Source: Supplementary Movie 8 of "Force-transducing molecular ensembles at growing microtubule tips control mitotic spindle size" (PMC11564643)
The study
The authors ask how the microtubule plus-tip tracking EB proteins and the minus-end directed motor HSET (kinesin-14) contribute to forces in the mitotic spindle, using optical traps, purified proteins, simulations and live human cells.

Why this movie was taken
It is the no-rapamycin condition of the live-cell test. π-EB1 H1299 cells (human) carry an EB1 that blue light inactivates. They also express EB1ΔC-mApple-FRB (red) and FKBP-mGFP-HSETΔN (green), truncated proteins that rapamycin would link together; here no rapamycin was given. Cells were held in metaphase with MG132. The first timepoint was taken before blue-light stimulation and the rest during it. Spinning disk confocal, z-stacks over 15 µm in 1 µm steps; whether a projection or one plane is shown is not stated. Single two-colour panel, printed clock 00:00 to 07:57 min, scale bar 10 µm. The file has 46 frames but only about 4 distinct images.

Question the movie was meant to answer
Does the spindle change once blue light is on, and if so how and when?

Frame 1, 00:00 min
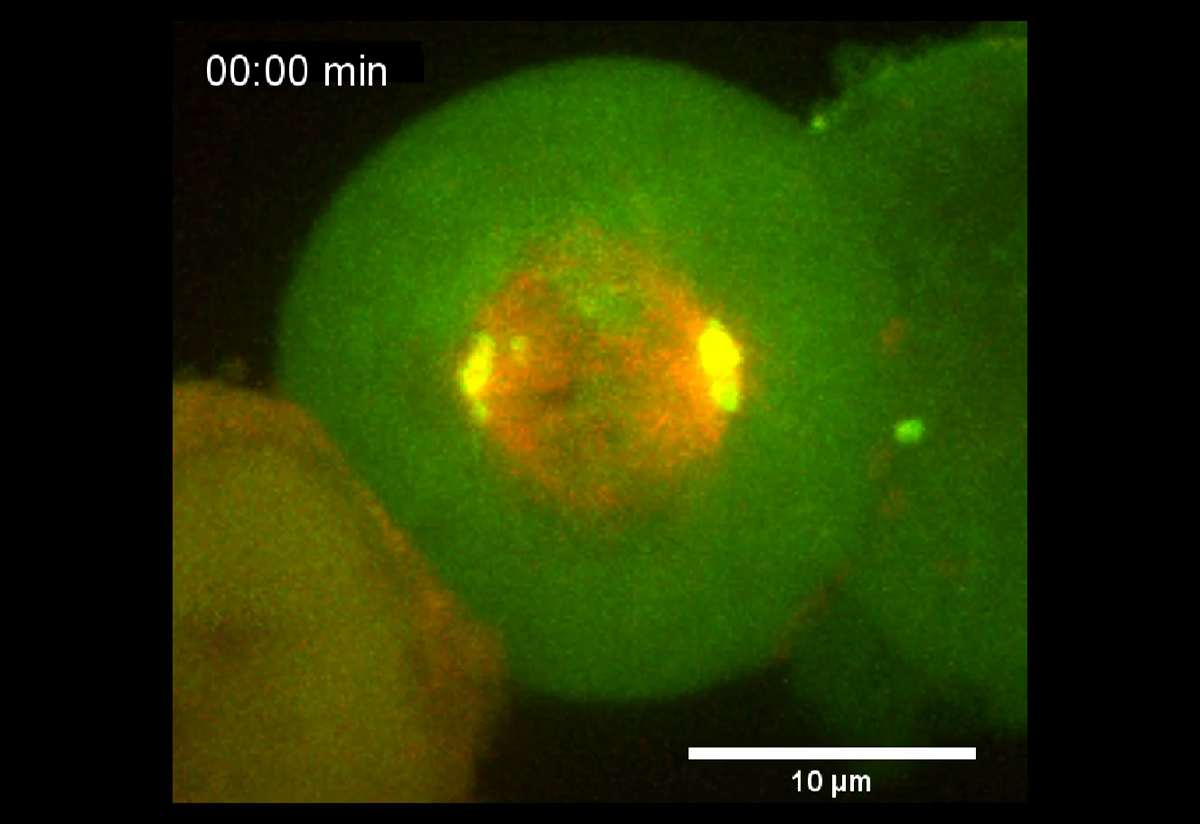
This rounded human cell is held in metaphase: MG132 blocks the proteasome, so cyclin B and securin persist and anaphase cannot begin. Its bipolar spindle is a balance of forces, with sliding motors such as kinesin-5 pushing the poles apart. Minus-end directed HSET crosslinks and slides microtubules and can draw asters together, but its net role is debated: removing it shortens spindles slightly in RPE-1 cells (PMC9393730). In other work HSET binds EB1 and tracks growing ends (PMC6037785). EB1 recruits its partners through its C-terminal half, and blue light splits that half of π-EB1 from the microtubule-binding half.

The two reporters carry the parts of a replacement link. EB1ΔC-mApple-FRB keeps microtubule binding but cannot recruit normal partners, and FKBP-mGFP-HSETΔN keeps the motor but lacks its tail. Without rapamycin they should stay unlinked, so this cell tests what losing EB1 function does alone.

Before stimulation, the spindle is intact but short and broad, its bright poles about 8.5 µm apart. EB1ΔC marks fibres throughout the spindle body, and one faint fibre, in line with a pole, runs about 3 µm beyond the spindle surface toward the cortex. It is probably a microtubule bundle, perhaps astral. Much of HSETΔN is diffuse in the cytoplasm, as expected for a motor without its second microtubule-binding site. Both signals are strong at the poles, where minus ends gather; this overlap does not show binding between them. The darker patches mid-spindle are probably unlabelled chromosomes.

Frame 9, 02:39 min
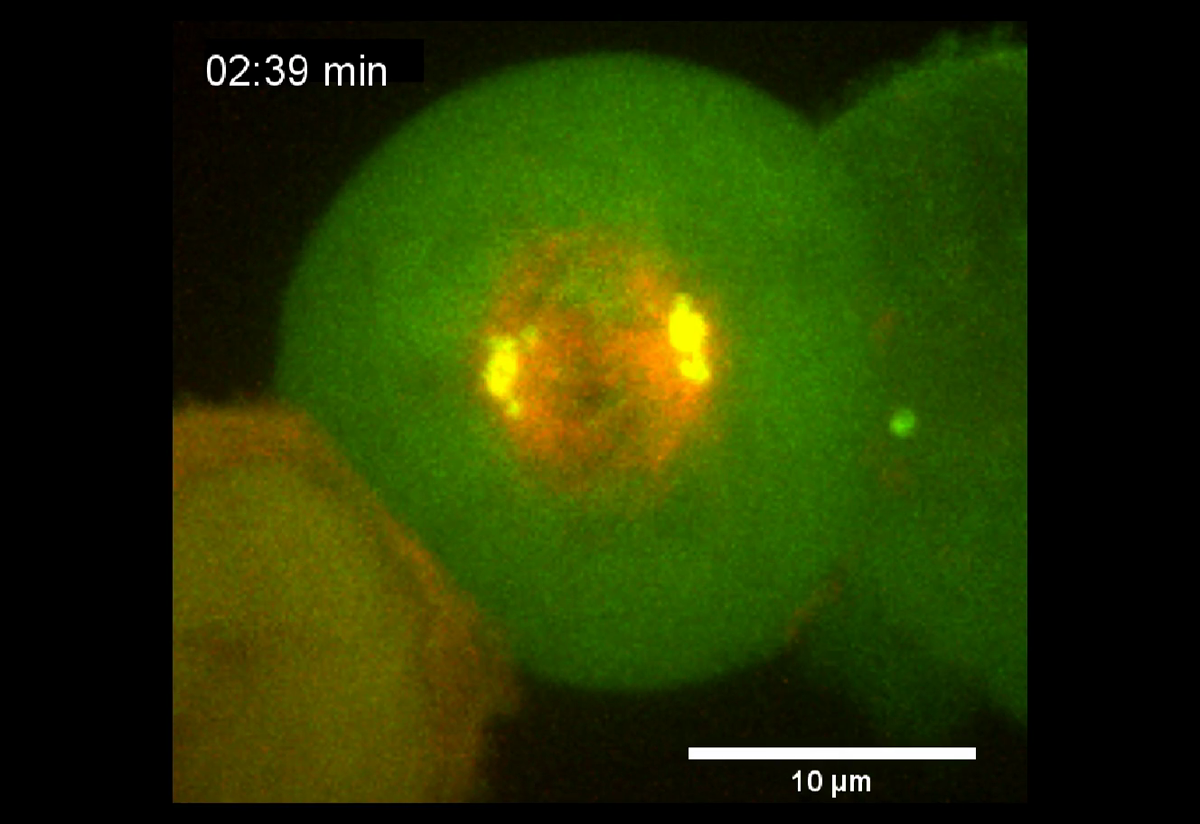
The spindle has shortened during blue-light exposure while staying bipolar. Its poles are now about 6.5 µm apart instead of 8.5, and both moved inward inside a cell whose outline barely changed. Outward support for the poles has therefore probably weakened relative to inward pulling. In other work on π-EB1 cells, EB1 inactivation shortens metaphase spindles by disrupting force-producing contacts of astral microtubules with the cortex (Dema et al. 2022, cited in PMC9917429), where dynein pulls on the poles. Here the single EB1ΔC-marked fibre that reached beyond the spindle surface before stimulation is no longer visible. Its loss fits that idea but proves little: one fibre can shrink or leave focus by chance, and dynein is unlabelled. Weaker growth of spindle microtubules may also contribute, since blue light attenuates microtubule growth in other π-EB1 cells (PMC9917429).

The spindle has not come apart: EB1ΔC still marks its body, which lost less width than length and so looks rounder. HSETΔN remains at the poles and diffuse in the cytoplasm, so unlinked reporters have not visibly prevented the shortening. Tilting toward the viewing axis could mimic it, but would need roughly 40°. Two timepoints cannot show when shortening began.

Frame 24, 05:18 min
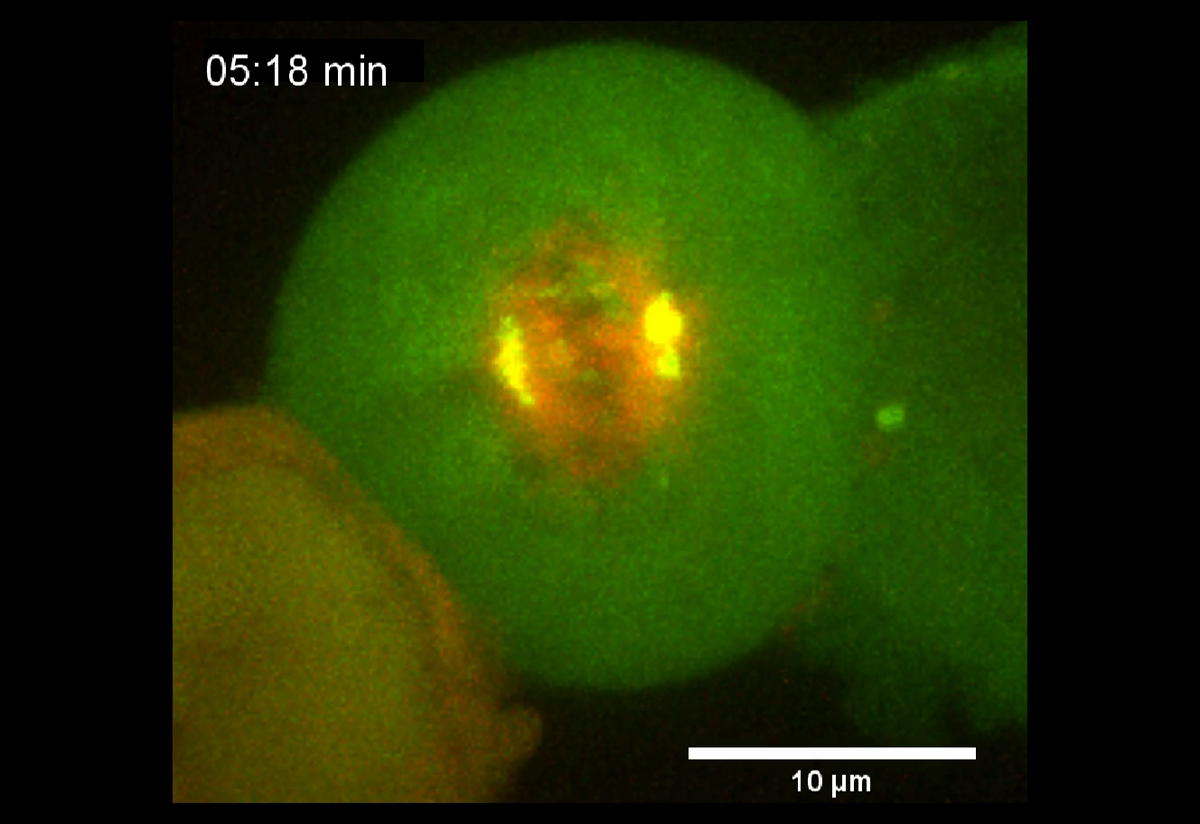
The spindle keeps shortening under blue light, but more slowly. Its poles are now about 5.4 µm apart, a loss of roughly 1.1 µm compared with 2 µm over the previous interval. Allowing for a small drift of the whole cell, both poles moved inward by similar amounts. This slowing would fit a force balance settling toward a shorter length after EB1 loss, as outward pushing by sliding motors or compression of the spindle's microtubules and chromosomes increasingly resists inward pull, though neither is measured here.

The spindle body, marked by EB1ΔC, has kept its width, so the spindle is now clearly wider than long. It remains bipolar, so enough pole-separating force persists to prevent collapse. HSETΔN stays concentrated at the poles; faint patches inside the spindle may be motor on microtubule bundles, but are too weak to interpret. Tilt alone would now have to reach about 50°, which makes true shortening more likely without excluding some tilt.

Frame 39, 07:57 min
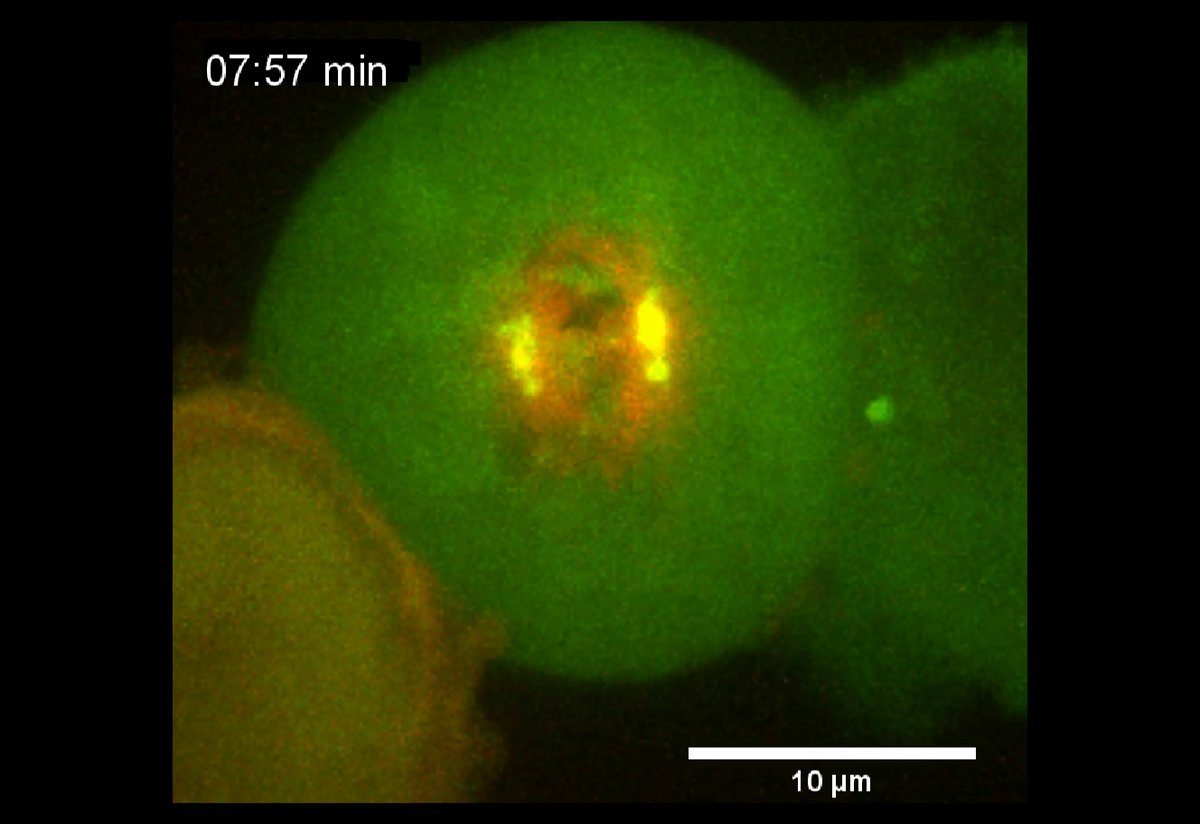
The spindle is still shortening nearly eight minutes into the movie, but at a falling rate. Its poles are about 4.5 µm apart, close to half the starting length, and successive intervals cost roughly 2, 1.1 and now 0.8 µm. The decline still fits inward pull meeting growing resistance, but no plateau has been reached, so a new balance is not yet shown. Relative to the slightly shifted cell, one pole did most of the moving, unlike before, though drift makes this uncertain.

EB1ΔC still marks a wide spindle body, now with sharper dark gaps between the poles, probably chromosomes crowded into less space or simply a changed focal level. HSETΔN stays at two separate poles, so bipolarity survives. Tilt alone would need almost 60°.

Without rapamycin, neither reporter prevents the shortening, as expected if EB1's lost recruitment function matters. Attributing it to EB1 loss needs an unstimulated control; testing the link needs the rapamycin condition.

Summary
The metaphase spindle balances forces that separate its poles against forces that draw them together. MG132 blocks anaphase here, and blue light splits π-EB1, which in other work removes partner recruitment at growing plus ends. Without rapamycin, EB1ΔC and HSETΔN should stay unlinked.

At 00:00, before stimulation, the spindle was bipolar and broad, with poles about 8.5 µm apart. EB1ΔC marked its body and one fibre reaching about 3 µm beyond it; HSETΔN was concentrated at the poles and diffuse in the cytoplasm. Under blue light the poles approached to about 6.5 µm at 02:39, 5.4 µm at 05:18 and 4.5 µm at 07:57. The outer fibre was not seen again. The spindle lost nearly half its length at a falling rate, with no plateau. It kept most of its width and two separate poles.

The balance probably shifted inward because astral pulling or microtubule growth weakened, while resistance rose as the spindle shortened. None of these forces was measured.

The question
Yes: the spindle changes, becoming progressively shorter while staying bipolar. Shortening is already clear at 02:39 compared with 00:00, and continues through 05:18 and 07:57. The movie shows the change clearly but answers the question only partly. Four timepoints cannot fix when shortening began within the first interval, or whether it was about to stop. Tilt could contribute, although explaining the final length by tilt alone would require almost 60°. In the study's interphase control, EB1 comets fade within about 10 s of blue light, so EB1 was probably inactivated well before 02:39. In the companion cell given rapamycin, the poles did not approach: they were about 7.4 µm apart at 00:00 and 8.4 µm at 08:35. This fits linking the reporters restoring outward support, but compares one cell with one cell. It also makes blue light alone, without EB1 loss, a less likely cause. An unstimulated cell was not shown, so attributing the shortening to EB1 inactivation is likely but unproven.

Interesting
1. The spindle shortens far more than it narrows: its pole distance nearly halves, while its width falls only by about an eighth, mostly before 02:39. Chromosomes or crosslinked bundles may set its width separately. I am fairly sure of the shape change, not its cause. Labelled chromosomes and tubulin in full z-stacks would test this and exclude tilt.

2. Both poles are broad, with several HSETΔN foci, even before blue light; one focus lying just inside a pole is no longer distinct by 05:18. HSETΔN may disturb pole focusing, or the cell may have extra centrosomes. The rapamycin cell has compact, round poles despite HSETΔN, so HSETΔN does not always broaden them, though there it should be linked to EB1ΔC. The foci are clear; their origin is uncertain. Centrin staining and expression-matched cells without HSETΔN would separate these.

3. The spindle axis turns by roughly 8° before 02:39, then changes by only a few degrees, and the spindle stays near the cell's centre. Weaker cortical anchoring could permit turning while other forces maintain centring. My confidence is low, since ordinary spindle rocking could do this. Faster 3D imaging of many cells, with and without blue light and with astral microtubules and cortical dynein labelled, would test it.

